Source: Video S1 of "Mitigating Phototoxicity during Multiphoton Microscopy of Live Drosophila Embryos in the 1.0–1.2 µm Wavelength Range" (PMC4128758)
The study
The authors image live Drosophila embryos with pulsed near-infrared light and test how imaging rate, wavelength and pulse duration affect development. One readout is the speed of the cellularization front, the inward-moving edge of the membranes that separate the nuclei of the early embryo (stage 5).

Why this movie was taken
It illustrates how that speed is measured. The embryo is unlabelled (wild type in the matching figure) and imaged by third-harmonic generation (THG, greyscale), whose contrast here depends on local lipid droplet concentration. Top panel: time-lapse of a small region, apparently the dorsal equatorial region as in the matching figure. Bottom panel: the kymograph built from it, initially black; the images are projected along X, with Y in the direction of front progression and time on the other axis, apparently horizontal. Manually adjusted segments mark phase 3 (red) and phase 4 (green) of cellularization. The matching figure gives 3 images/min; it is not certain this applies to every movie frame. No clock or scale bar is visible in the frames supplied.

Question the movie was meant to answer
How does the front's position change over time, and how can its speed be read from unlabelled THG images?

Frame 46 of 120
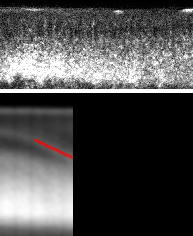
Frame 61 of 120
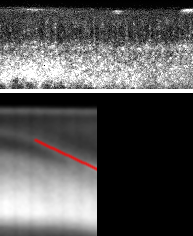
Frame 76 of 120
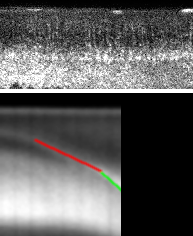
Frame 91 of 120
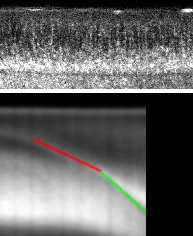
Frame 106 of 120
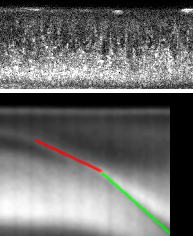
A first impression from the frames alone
Deep droplet store dims within about 10-15 frames around the phase 3 to 4 switch, before the front reaches it. Seen: the store is near saturation at frames 62-65, clearly dimmer at 72-76, and almost even along the embryo by about 82. The kymograph shows a fairly abrupt drop near frames 67-72, while the front is still well above most of this cytoplasm and the surface line keeps its brightness. Simple enclosure by passing furrows therefore does not explain the dimming. Inference: droplets may be released from a basal crowding zone, mixed with the yolk cell, pulled toward the front, or advected out of the section just as ingression speeds up. The notes mention a dimmer deep store but not that it dims ahead of the front or coincides with the switch. Changed optical transmission through deeper cells remains possible.

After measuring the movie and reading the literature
Fat-droplet layer fades as it spreads inward
In one early fly embryo the bright fat-droplet layer fades by about a sixth before the inward-growing membranes reach it, and in the one other embryo that could be tested a similar fading came with a thicker layer and almost unchanged total signal, which suggests spreading rather than loss.

Early in stage 5 the fly embryo holds a dense layer of lipid droplets between its nuclei and the central yolk. The first reader saw this store fade around the switch from slow to fast membrane ingression, before the membranes arrived.

First, what could not be tested. Only one embryo has switch timing. Video S1 crops away the basal edge of the store, so it cannot show whether total signal is conserved; signal within the crop falls 4-9%. No droplet label or flow measurement is available, so the mechanism is untested.

The fading itself is real. In all 12 column bands of Video S1, rows 62-74 fall to 0.78-0.92 of their earlier level, while the surface line and apical cytoplasm stay at 0.98 and 1.01. The front reaches these rows only at frames 79-92, so enclosure by furrows is not the whole cause. But three parts of the claim weaken. The sharp drop near frames 66-68 is largely whole-frame flicker. The loss is not greatest on the left; clipping there makes it conspicuous and under-measured. And the link to the switch is loose: fitted onsets range over frames 36-60, all before the speed break at 63-64, and the right end had already declined by a comparable amount early in the movie.

What does it mean? Video S2, another embryo with full depth in view, is the only direct test. On its dorsal side, in ten windows, the peak falls in 10 of 10 and the basal edge moves inward in 10 of 10. Width at a fixed threshold grows in 9 of 10, by 13%; my first figure of 26% was inflated by a moving threshold. The depth integral stays within 10% in 10 of 10, and changing the brightness mapping or weighting by radius alters it little. Signal ahead of the front is replaced by signal behind it. The ventral side did not give a usable test.

Seen: fading, inward spread and near-constant total on the dorsal side of one embryo. Inferred: a droplet pool being redistributed as the yolk edge moves inward and cells enclose it. This favours the reader's redistribution options over net loss or optical darkening, but does not separate bulk flow from motor transport.

The source text describes only contrast at the front; Fig. 2C plots the fading without comment, and Fig. 3 has no droplet profile. The nearest opened paper reports timed droplet transport in cycle 14; another reports their allocation to peripheral cells. I found no report of the store fading ahead of the front, in searches limited to open titles and abstracts. This is a modest, expected detail of a known process.

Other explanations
1. Motor-driven droplet movement as the main cause: apical net transport in later cycle 14 is published. It also conserves the total, so S2 cannot exclude it; inward shift of the basal edge is not what apical transport alone predicts. About 0.15.
2. Net loss (consumption, out of section, deep yolk mixing): the 4-9% S1 crop loss allows it; S2's near-constant total argues against it before gastrulation. The later fall in S2 (frames 9-14) accompanies gastrulation movements (by eye). About 0.1.
3. Optical transmission through overlying tissue: the section is sagittal/equatorial, so image depth is not optical depth, but tissue lies above it. Against: a band at rows 50-55 gains up to 24% and the lowest rows gain 4-12% while rows between lose about 10%. About 0.1.
4. Laser/detector/focus: explains the dip at 66-69, not the lasting fall, since surface and apical levels hold. About 0.05 for the trend.
5. Enclosure by passing furrows alone: rejected for rows 62-74, where dimming precedes the front by over 20 frames.

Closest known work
Nearest: PMC2582182 (opened by keyword): net basal droplet transport in early cycle 14 (clearing), net apical transport in later cycle 14. Same: timed droplet redistribution in this stage. Left as new: a depth profile of the basal store relative to the front, showing fading ahead of it with near-constant total in one embryo.
PMC10449164 (opened by keyword): most droplets end in peripheral cells, not the yolk cell; wild type has a large pool basal to nuclei. Same pool, endpoint allocation; no front timing or layer thickness.
PMC5511145 (opened by keyword): mitochondria; not a match.
PMC4958320 (not opened): abstract on myosin flow in cellularization.
PMC4128758 (source): front contrast only.

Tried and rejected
Step model: a slope break beat a step for frames 30-80 on the left (BIC 133.9 vs 164.7) and right (150.0 vs 182.7), though on the right a break plus an upward step fitted best (138.9). Purely front-tied onset: rejected, since in rows 62-74 onset shifts about 4 frames while front arrival shifts 13. Relative-threshold layer width (x1.26): replaced by fixed threshold (x1.13). S2 ventral side: ventral gastrulation and poor edge detection; peaks and integrals changed strongly there, in both directions, so conservation is claimed only dorsally. First ridge script crashed; replaced.

